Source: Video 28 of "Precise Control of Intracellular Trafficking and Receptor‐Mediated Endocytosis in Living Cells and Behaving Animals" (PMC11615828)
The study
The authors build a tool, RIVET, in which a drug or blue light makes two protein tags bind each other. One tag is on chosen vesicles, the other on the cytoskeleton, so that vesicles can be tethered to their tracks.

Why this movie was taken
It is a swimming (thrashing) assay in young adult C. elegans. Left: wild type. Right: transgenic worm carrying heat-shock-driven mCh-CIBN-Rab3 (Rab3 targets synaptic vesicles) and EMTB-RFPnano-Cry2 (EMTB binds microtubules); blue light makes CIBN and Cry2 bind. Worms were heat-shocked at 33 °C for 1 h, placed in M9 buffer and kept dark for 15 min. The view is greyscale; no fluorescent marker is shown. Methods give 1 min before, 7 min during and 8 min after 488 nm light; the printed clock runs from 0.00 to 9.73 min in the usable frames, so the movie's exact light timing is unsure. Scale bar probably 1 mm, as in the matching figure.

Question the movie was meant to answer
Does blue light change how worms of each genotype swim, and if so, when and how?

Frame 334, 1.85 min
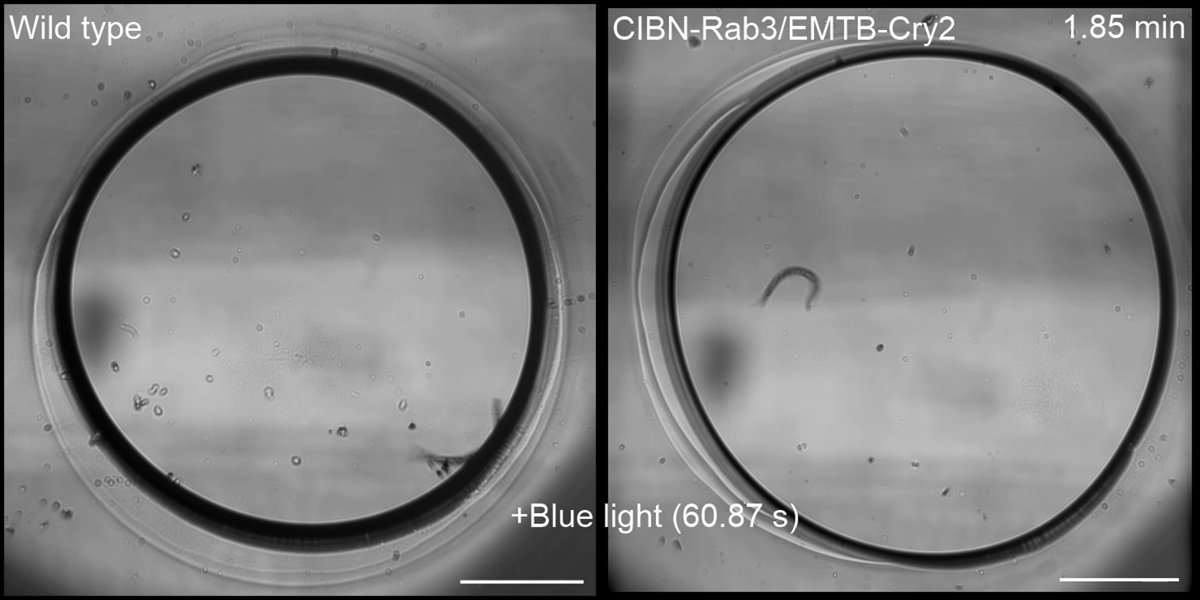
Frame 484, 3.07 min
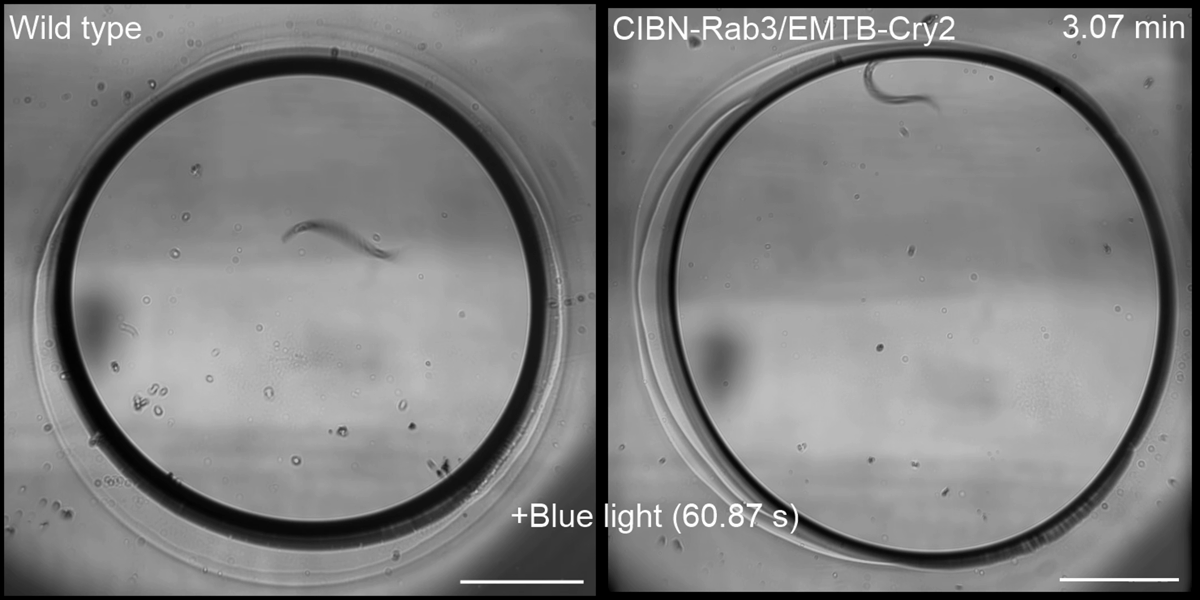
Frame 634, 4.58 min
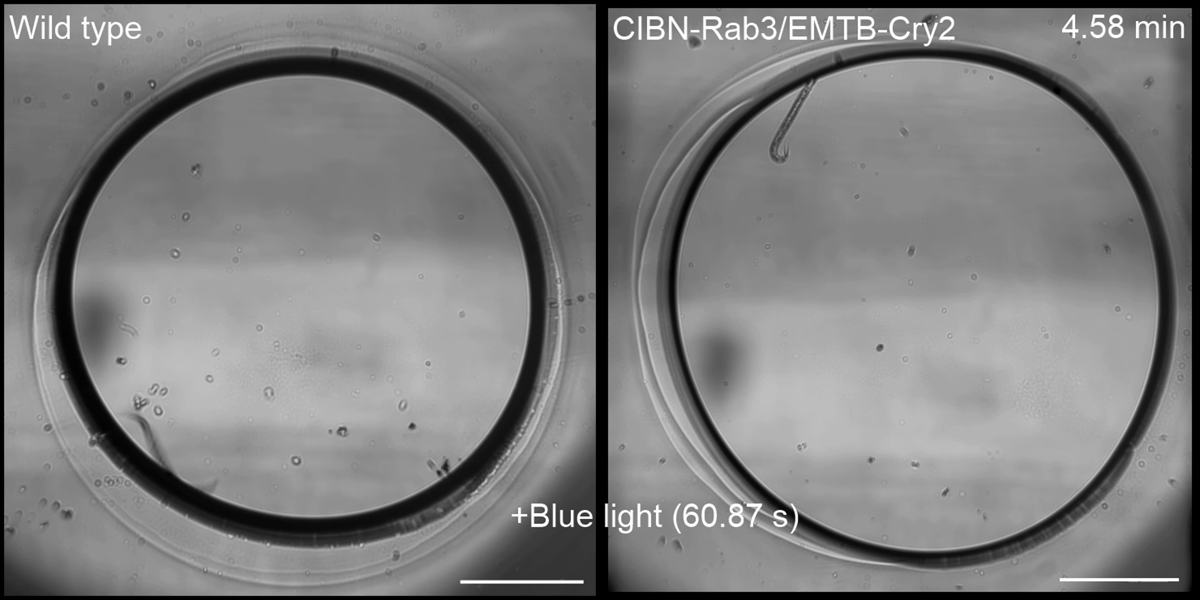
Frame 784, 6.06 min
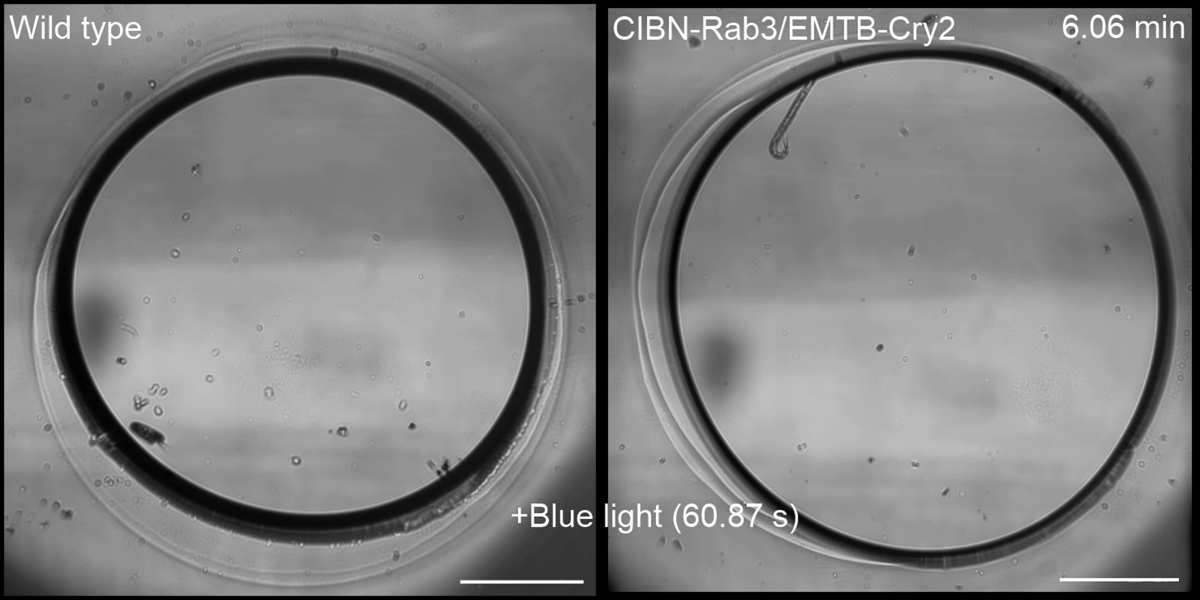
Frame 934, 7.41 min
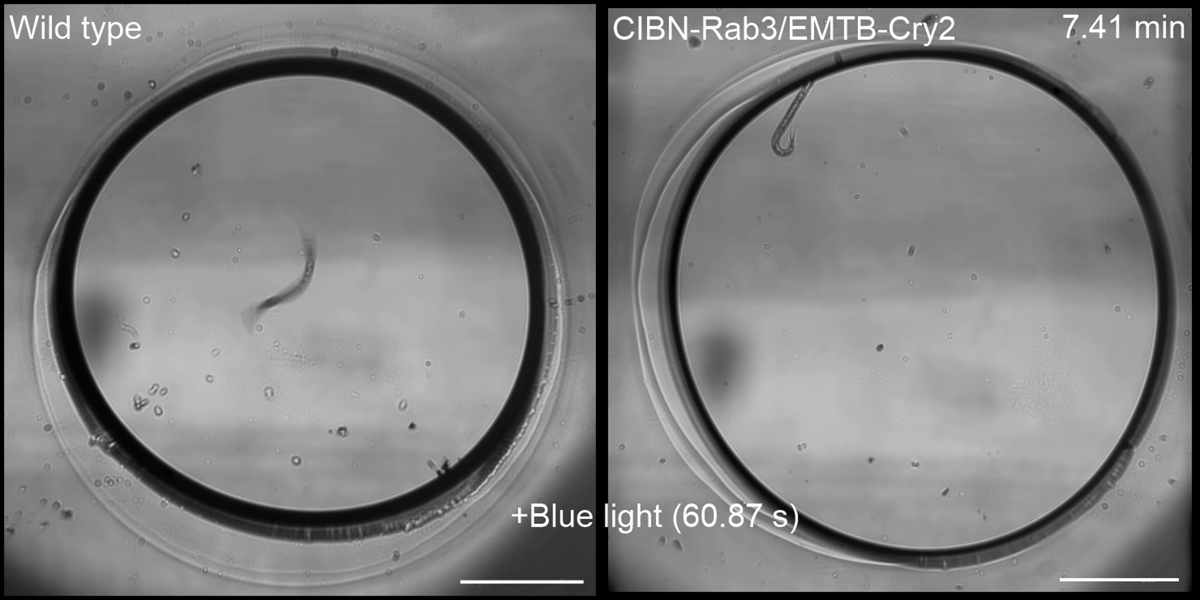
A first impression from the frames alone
Swimming stops all at once after more than three minutes of blue light. Frames: the transgenic worm is bent and moving at 4.27 min. By 4.58 min it is a sharply resolved straight shaft with one hooked end, and it keeps that place for minutes. The notes put the stop at 4.37-4.40 min, about 3.4 min into light, with no visible run-down. Established: Cry2-CIBN binding typically takes seconds, and slow emptying of release sites should weaken bends before abolishing them. Inference: tethering may slowly erode a reserve or recycling pool until the swim circuit crosses a threshold, or the worm may switch into quiescence. The long latency followed by an all-or-none stop is not predicted by the background.

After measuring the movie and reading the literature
Lit worm stops swimming abruptly after 3.4 minutes
One worm whose synaptic vesicles can be tethered by light swam for about 3.4 minutes of blue light and then stopped within about two seconds; the paper already reports and explains the delay as a gradual slowdown of a group, but not this one-step stop or the worm's stirring before the light went off.

The observation holds for 1 of 1 transgenic worm. It swims through the first 3.4 min of blue light and is still 1.8 s later, between kept frames 617 and 619. Steps below 350 changed pixels number 0 of 216 in light before the stop, 162 of 163 during it, and 0 of 590 in the wild-type worm beside it. Brightness steps confirm the light label. Frozen or spliced frames are excluded.

No test for the cause can be run here. Dark transgenic worms, single-fusion worms, per-worm traces and synaptic recordings are missing, and no second swimming movie exists.

I looked for a run-down, since a fade would refute the claim. Posture change shows no significant trend (p 0.32). Net speed falls nominally before the stop, but the trend is not significant (p 0.17), and the wild-type worm falls more clearly (p 0.02). Extra coiling nearly vanishes away from the rim, at 3 of 42 frames against 0 of 45. So no run-down is shown, but sampling slower than a swim beat cannot exclude one.

The stop is not perfectly all-or-none. The tail hook tightens slowly after it, and the worm stirs at 7.51 min, half a minute before light-off. It approaches full swimming about 20 s after light-off. I first read that as too fast for vesicle release. Table S1 changes this: the off half-time for light-trapped VAMP2 vesicles is 68 s in COS7 cells, not minutes as in optoSynC. Only the stirring in light remains unexplained.

The paper already reports the main result: no early effect, slowing after about 5 min, wild type unaffected, and late depletion of ready vesicles because replenishment is blocked. Fig 6b shows a still hooked worm, and Fig 6c the mean of ten. Fig 5f and Table S1 show vesicle trapping in seconds, and S27 shows stable vesicle patterns in 3 of 3 regions after light. The first reader's pool idea is the authors' own.

What is left is small: one worm stopped in one step and stirred before light-off, while the text says 'gradually'. A quiescent bout is the main rival, since worms in liquid rest for minutes; 0 of 590 still wild-type steps argue against quiescence without the transgenes. Rim contact is less likely, because at least 16 earlier rim approaches in light gave no stop, though it may have set the moment.

Verdict: observation confirmed, mechanism inferred, main finding in the source paper.

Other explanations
1. Switch into a quiescent bout, perhaps favoured by weak transmission, heat shock or liquid (about 25 %). For: abrupt onset, held posture, arousal during light; wild-type worms in liquid have quiescent bouts lasting minutes; heat shock induces sleep-like quiescence (abstracts only). Against: wild type 0 of 590 steps still; group curves separate after light onset; published liquid assays run 90-180 min; tail bend differs from the mainly anterior/mid bends reported during lethargus flips. Deciding control (dark transgenic) missing; only 1 min of dark before light exists here (0 of 90 steps still).
2. Catching at the drop rim (about 10 %). For: one end lay at the rim through the whole stop. Against: about 16-34 earlier rim approaches in light (depending on distance cut-off) with 0 still steps; the free body was also motionless; the worm left unaided. Rim contact may still have set the moment.
3. Light toxicity or light effects on the fusions other than tethering (about 3 %). Wild type argues against light alone; single-fusion controls are absent.
4. Freeze-frame, splice or focus artefact (about 2 %). Against: no duplicate whole frames, wild type always moving, slow hook changes, matching brightness steps.

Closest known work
PMC11615828 (source, opened): nearest. Same delayed stop and same replenishment/depletion explanation; it describes a gradual group slowdown. Left as new: the step-like stop and in-light stirring of one worm.
PMC9763335 (optoSynC, opened): CRY2-based vesicle clustering suppresses swimming with tau_on 7.23 s, tau_off 6.35 min; same assay, much faster onset. A CRY2olig/CIBN-SNG-1 pair did not alter swimming in 15 min.
PMC2834598 (passages opened): wild-type worms in liquid alternate swimming with quiescence lasting minutes; no light or tethering.
PMC4099128 (passages opened): hockey-stick posture in larval lethargus; different stage and bend position.
PMC13110406 (abstract only): blue light arouses ivermectin-paralysed worms through LITE-1; a lead for the in-light movement.
PMC7478975 (abstract only): episodic swimming with power-law rest times.

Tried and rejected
Run-down before the stop: net-speed fall not significant and stronger in wild type; coiling rise disappears away from the rim. Fast recovery as evidence against tethering: withdrawn after Table S1. Two background-subtraction trackers unusable: drop edge drifts, no output. In the rolling-background tracker wild-type masks often included the rim; objects with axis over 200 px were dropped. Beat frequency not measurable: kept frames 0.66-1.3 s apart. Motion-blur sharpness gave no clear run-down. Freeze-frame and splice rejected. Searches on dynamin paralysis, acute light silencing and kinesin/vesicle transport gave no closer case.

